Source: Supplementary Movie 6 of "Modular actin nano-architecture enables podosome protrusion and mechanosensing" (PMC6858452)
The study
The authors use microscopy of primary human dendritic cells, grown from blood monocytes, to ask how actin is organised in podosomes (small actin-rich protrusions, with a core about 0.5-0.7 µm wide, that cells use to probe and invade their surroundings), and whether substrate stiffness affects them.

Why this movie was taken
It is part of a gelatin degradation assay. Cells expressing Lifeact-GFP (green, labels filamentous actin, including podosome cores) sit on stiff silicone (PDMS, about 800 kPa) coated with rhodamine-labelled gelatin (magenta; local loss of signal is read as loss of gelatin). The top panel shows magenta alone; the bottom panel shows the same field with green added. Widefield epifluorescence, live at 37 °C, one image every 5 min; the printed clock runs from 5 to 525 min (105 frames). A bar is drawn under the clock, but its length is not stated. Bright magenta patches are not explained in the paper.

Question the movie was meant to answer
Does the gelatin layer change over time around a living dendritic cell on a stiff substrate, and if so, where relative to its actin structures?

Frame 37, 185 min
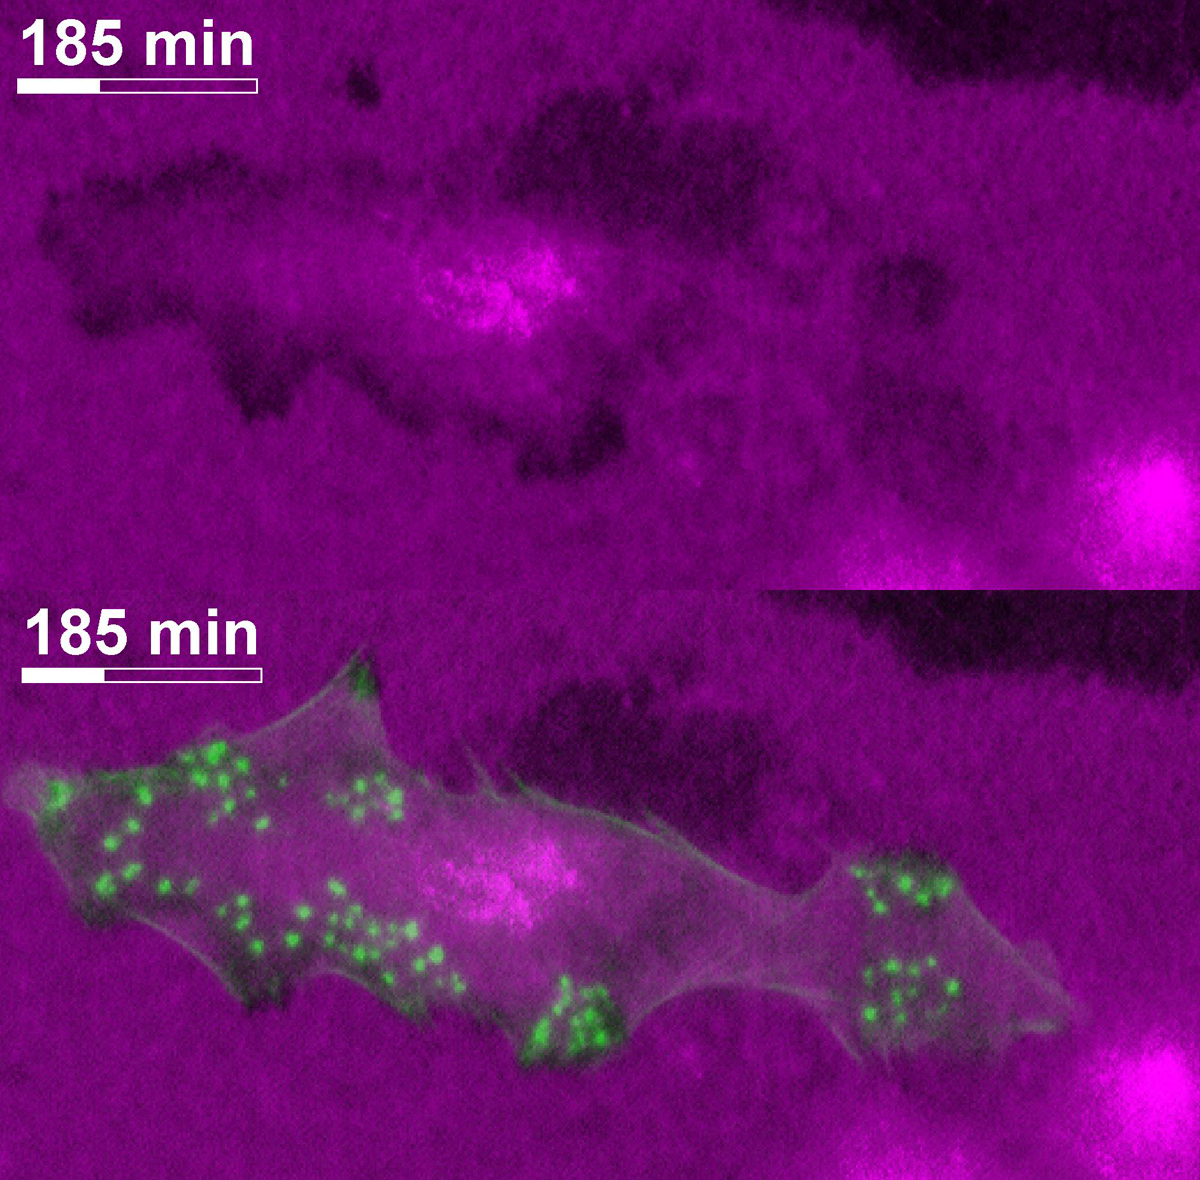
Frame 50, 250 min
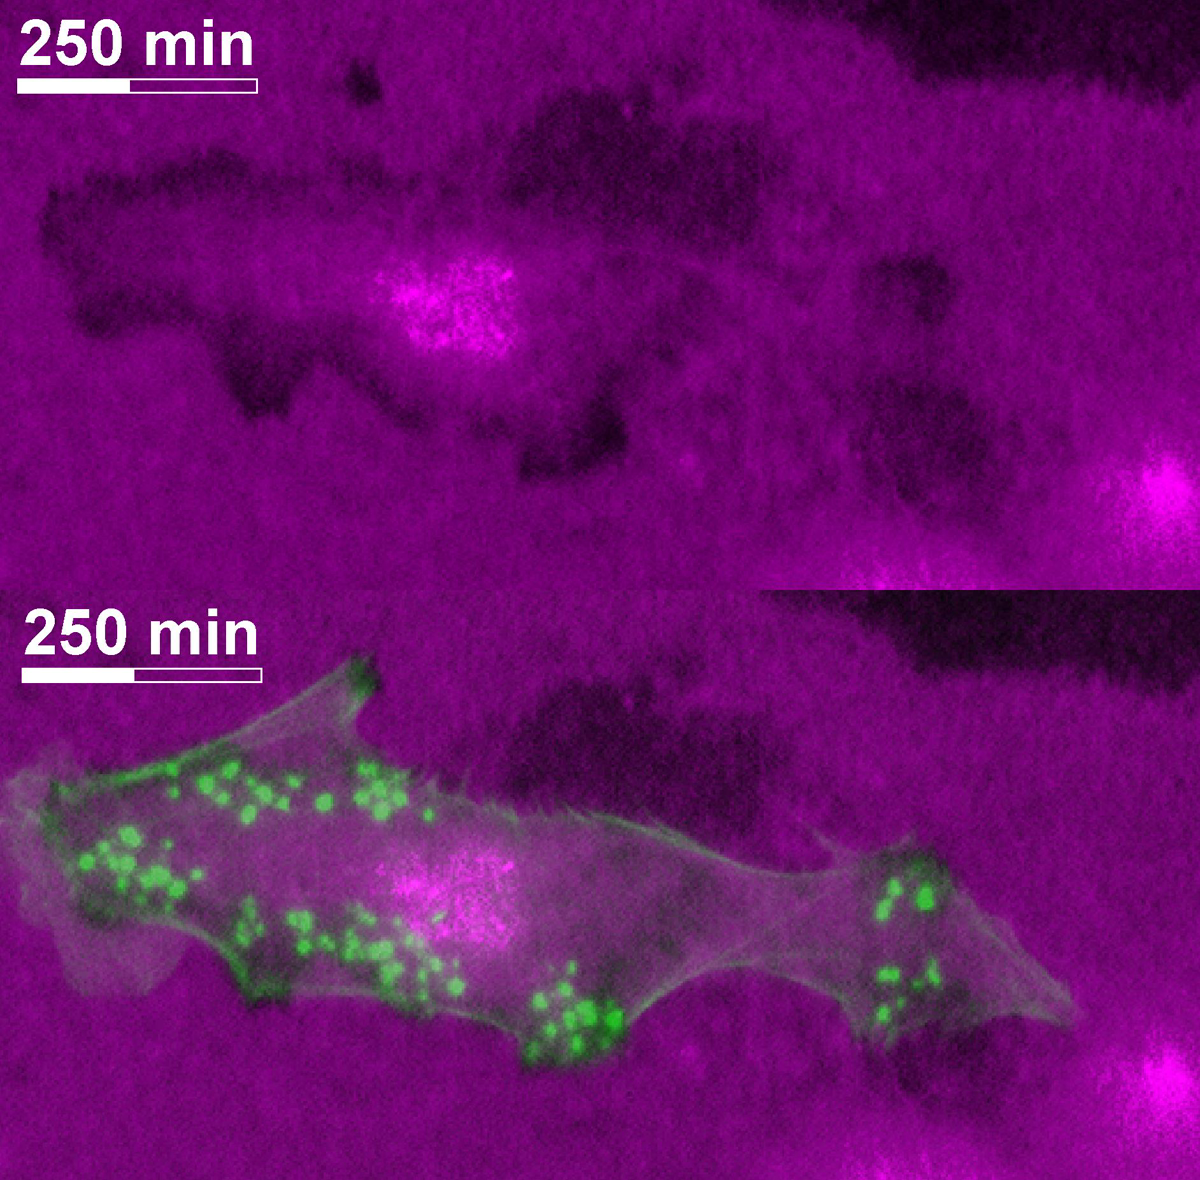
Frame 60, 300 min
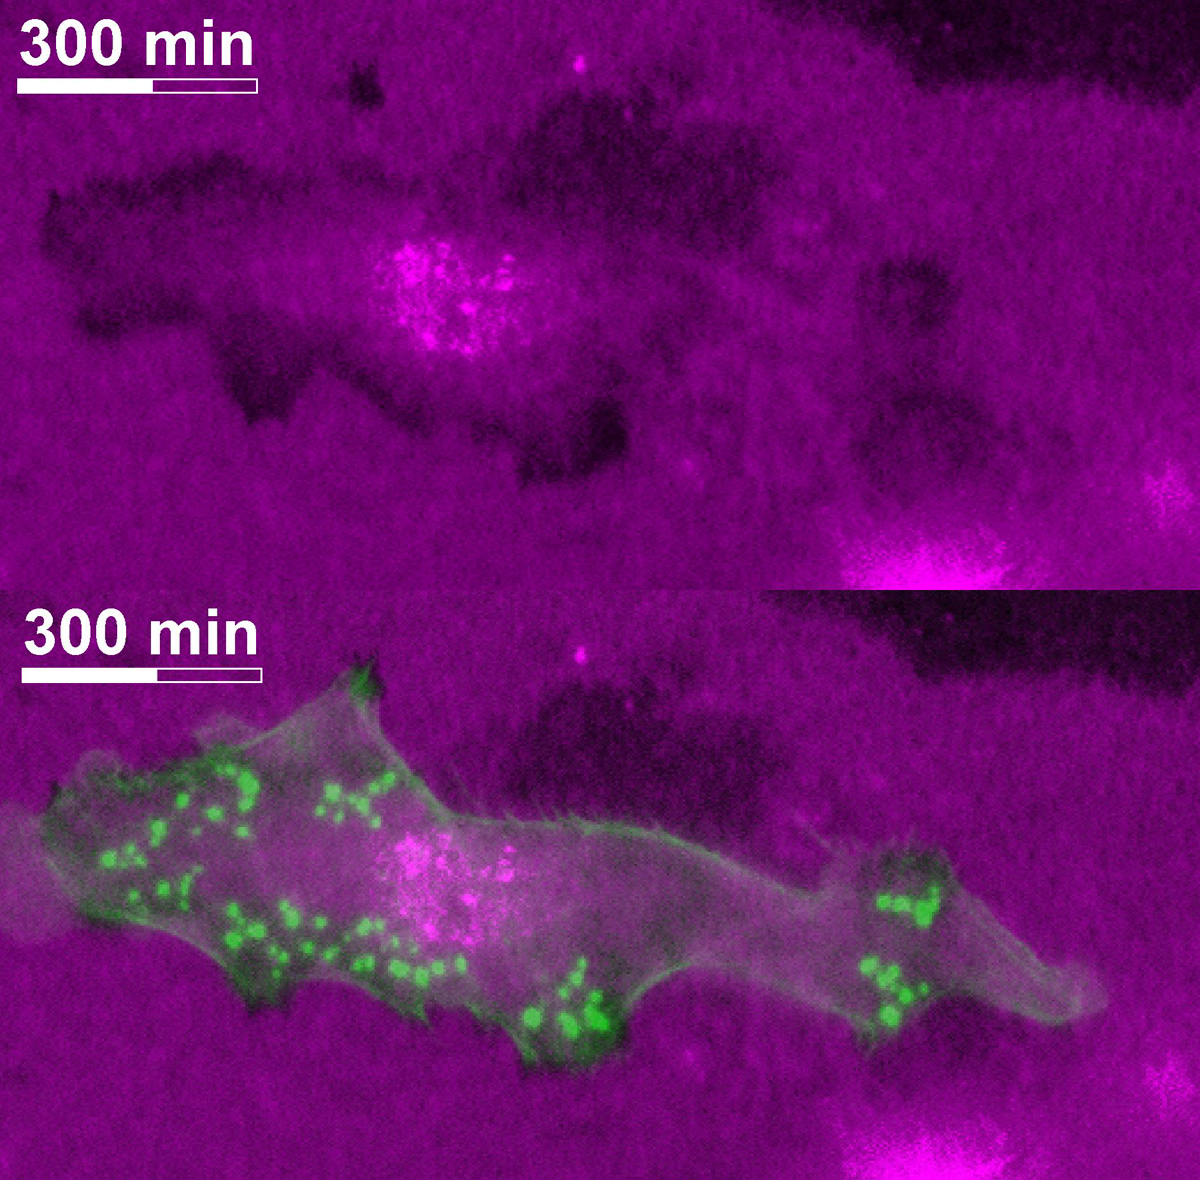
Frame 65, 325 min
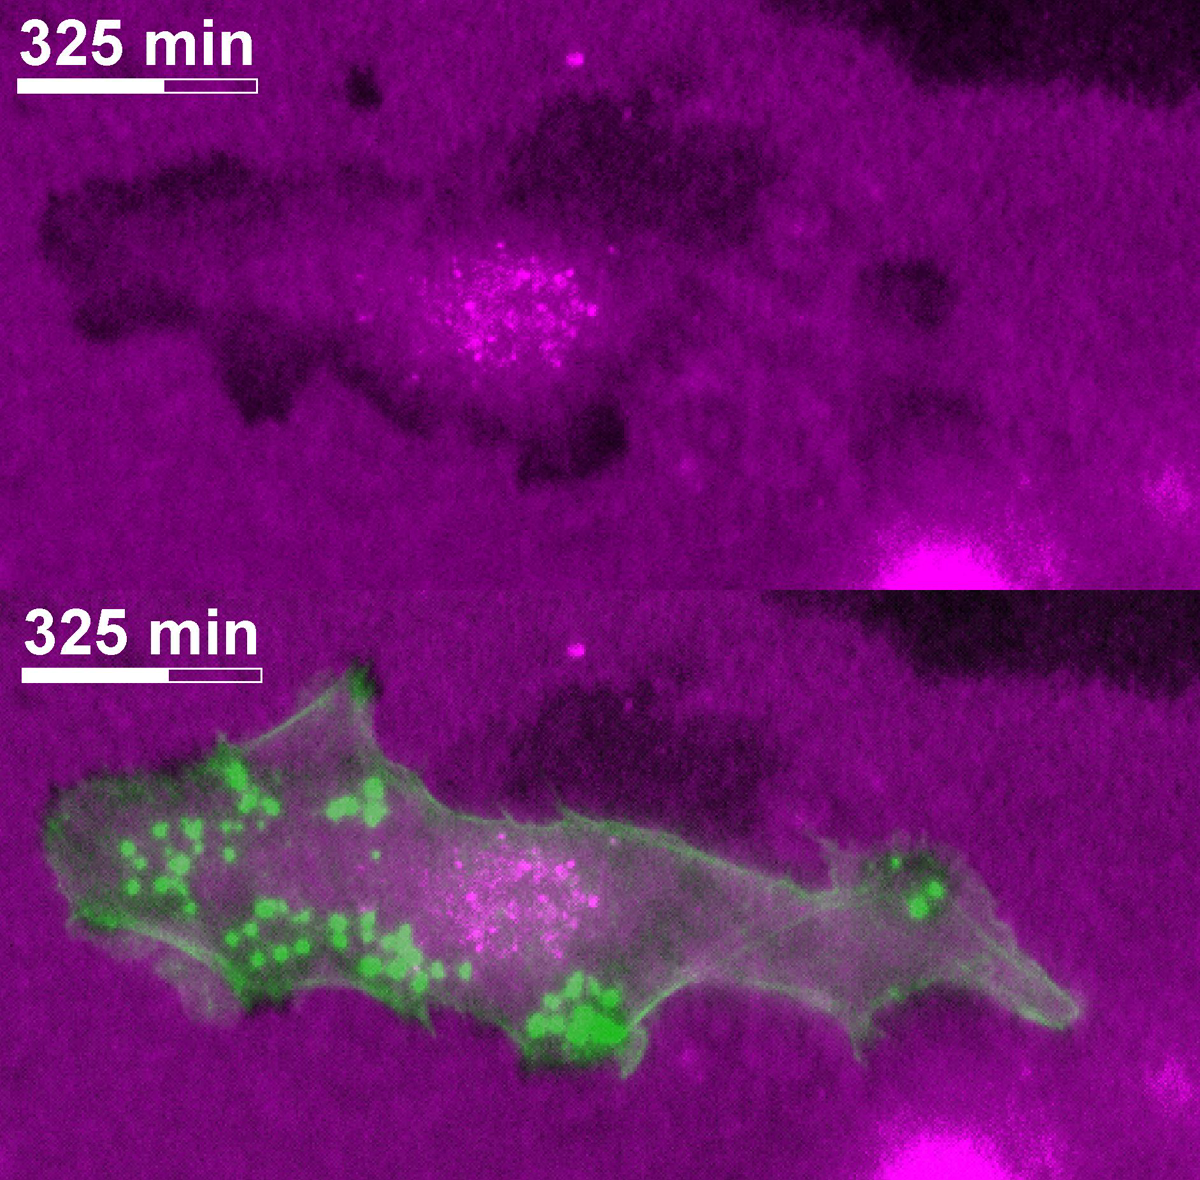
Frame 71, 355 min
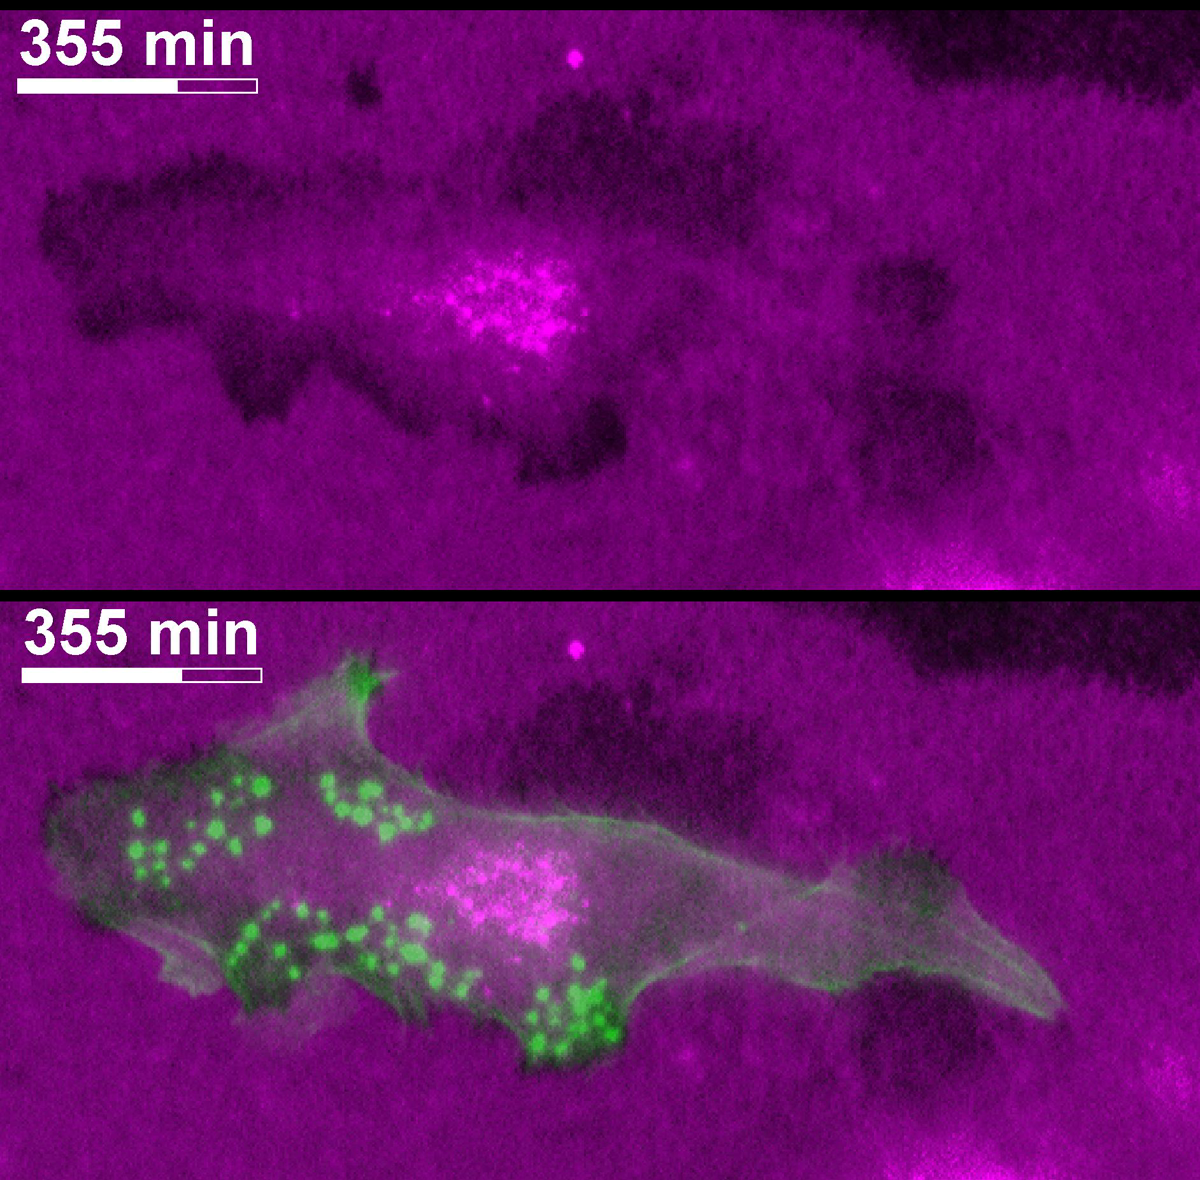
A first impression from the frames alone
Podosomes end up on the inner rim of the gelatin hole, as if the cluster retreats from the ground it has cleared. Seen: the upper far-end cores lie along the outer margin at 75-125 min. By about 210-345 min the remaining few sit on the nuclear side of the dark patch, and the last core disappears there. At 355 min cores form an arc around the inner side of another hole, and broad-end cores also move inward from a dark border. Inference: clearing the coat may remove adhesion ligand or change local mechanics, so new cores form where gelatin remains. That would be a self-limiting, inward-moving digestion front. Counter-evidence in the same movie: cores crowd over the darkest lower-margin hole at 325-405 min, so bare substrate does not forbid podosomes.

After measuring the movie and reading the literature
Podosomes shift inward but keep using cleared ground
In one dendritic cell, one of five groups of podosomes clearly ends up deeper inside the cell, on the inner half of the hole it sits on, but in none of the five groups did new podosomes favour gelatin that was still intact, so the images do not support a retreat from digested ground.

What cannot be settled comes first: this is one cell, without protease inhibition or pre-made gaps, so cause is untested. What can be asked is whether the retreat idea's predictions hold here.

The positional claim is true for one of five clusters. At the upper far end, cores lay about 30-34 px inside the cell edge until 195 min and 46-49 px inside at 200-340 min, a shift of roughly 1 µm, while the edge barely moved. The darkest part of the hole stayed near the margin, and the last core vanished on its inner half. The broad end shows a smaller shift. The lower far end deepens for a time, but then the cell edge retracts and leaves much of the hole outside. The lower-margin cluster moves outward, returns to its starting depth and stays on the darkest ground; the lower-mid cluster does not change.

If cores shun cleared ground, new ones should appear where gelatin is brighter. Compared with places of equal edge depth inside the same recent cluster, births fell on darker gelatin in 9 of 10 region-epochs, with intervals excluding zero in 7, and never clearly on brighter gelatin. That does not mean cores seek cleared ground, because earlier cores probably cleared it. Deaths should be commoner on dark gelatin. They were tied to brighter gelatin in 4 of 10 region-epochs, including the late upper far end, unclear in 5, and tied to darker gelatin in one, the early lower-margin cluster. That one result favours the retreat idea. The late upper far-end birth test, with 14 births, failed to recover a synthetic preference and so decides nothing alone. Nor did births lie significantly deeper than earlier cores, so how the cluster shifted remains unresolved.

A caution for readers of this assay: magenta dips slightly at each core and largely recovers within 10 minutes of the core's loss, even before any hole exists. Part of the darkness under a core is therefore not lost gelatin.

The paper reports loss beneath clusters and at focal adhesions; its stills of this cell leave out the far end. A reviewer noted stronger loss under focal adhesions, which could explain dark rims outside the cores, but no adhesion marker was imaged here. Dendritic-cell clusters are known to relocate by formation at one side and dissolution at the other. My inference, at about 75%, is turnover and margin remodelling with a cell-wide loss of podosomes. The finding is a minor local drift, not evidence for a self-limiting digestion front.

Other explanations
1. Loss of ligand or local mechanics on cleared ground drives an inward, self-limiting front (first reader): ~7%. For: UF drift and loss follow deepening of the hole; LM early deaths favour darker gelatin. Against: births and the other death tests, LM cores staying over the darkest hole.
2. Margin adhesions or radial actin occupy the rim, deepen the hole there and keep cores inward: ~25% as a contributor, overlapping the best explanation. For: spiky Lifeact at the UF margin outside the cores; reviewer 2 saw the strongest loss under focal adhesions rather than podosomes and the paper mentions such degradation. Untested: no vinculin label in this movie.
3. Cell-edge retraction leaves the hole behind: shown for LF, not for UF.
4. Artefact. Stage offset corrected, and the mask-threshold step removed; the UF drift remains. A real artefact exists: magenta dips 2-3 grey levels at a core and is largely back within 5-10 min of its loss, already -2.7 at f1-8 before any hole, so same-time darkness at a core is not all lost gelatin. This is why lagged or ring gelatin was used.
5. Cell-wide decline of podosomes, far end first, then lower margin, then broad end: seen in the movie sheets; cause unknown.

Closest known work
Nearest opened: PMC5062568 (passages): dendritic-cell podosome clusters translocate by new podosomes at the front and dissolution at the rear, individual cores not moving. Same: relocation of a cluster without moving cores. Different: no gelatin readout. Left as new: only the position of cores relative to a growing hole, in one cluster of one cell. PMC6858452 (source, opened): same cell, no drift analysis. PMC3423073 (passages): trails of podosome-sized fibronectin loss in microglia, attributed to migration and turnover. PMC6706427 (passages): gelatin loss at peripheral focal adhesions in RPE cells. PMC6401089 (passages): DC gelatin loss needs PLD, fixed cells. PMC4103095 (passages): live invadopodia analysis tool. PMC12364889: opened, no matching passage. Nine searches (15-17, 23-25, 32, 33, 37), titles and abstracts only, showed no report of podosomes retreating from cleared matrix.

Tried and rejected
First Hessian call failed and was rewritten. My first death test used same-time gelatin with no interval and is biased by the dip at bright cores; replaced by lagged and ring gelatin, which revealed the opposite sign in LM early. My first depth measure had a threshold step at f40 and led me to say LF never deepened; corrected. Detections after ~f75 at the far end include non-core specks and were not used. Gelatin loss rate under cores versus >40 px away was inconclusive and not higher under cores in 2 of 4 epochs.

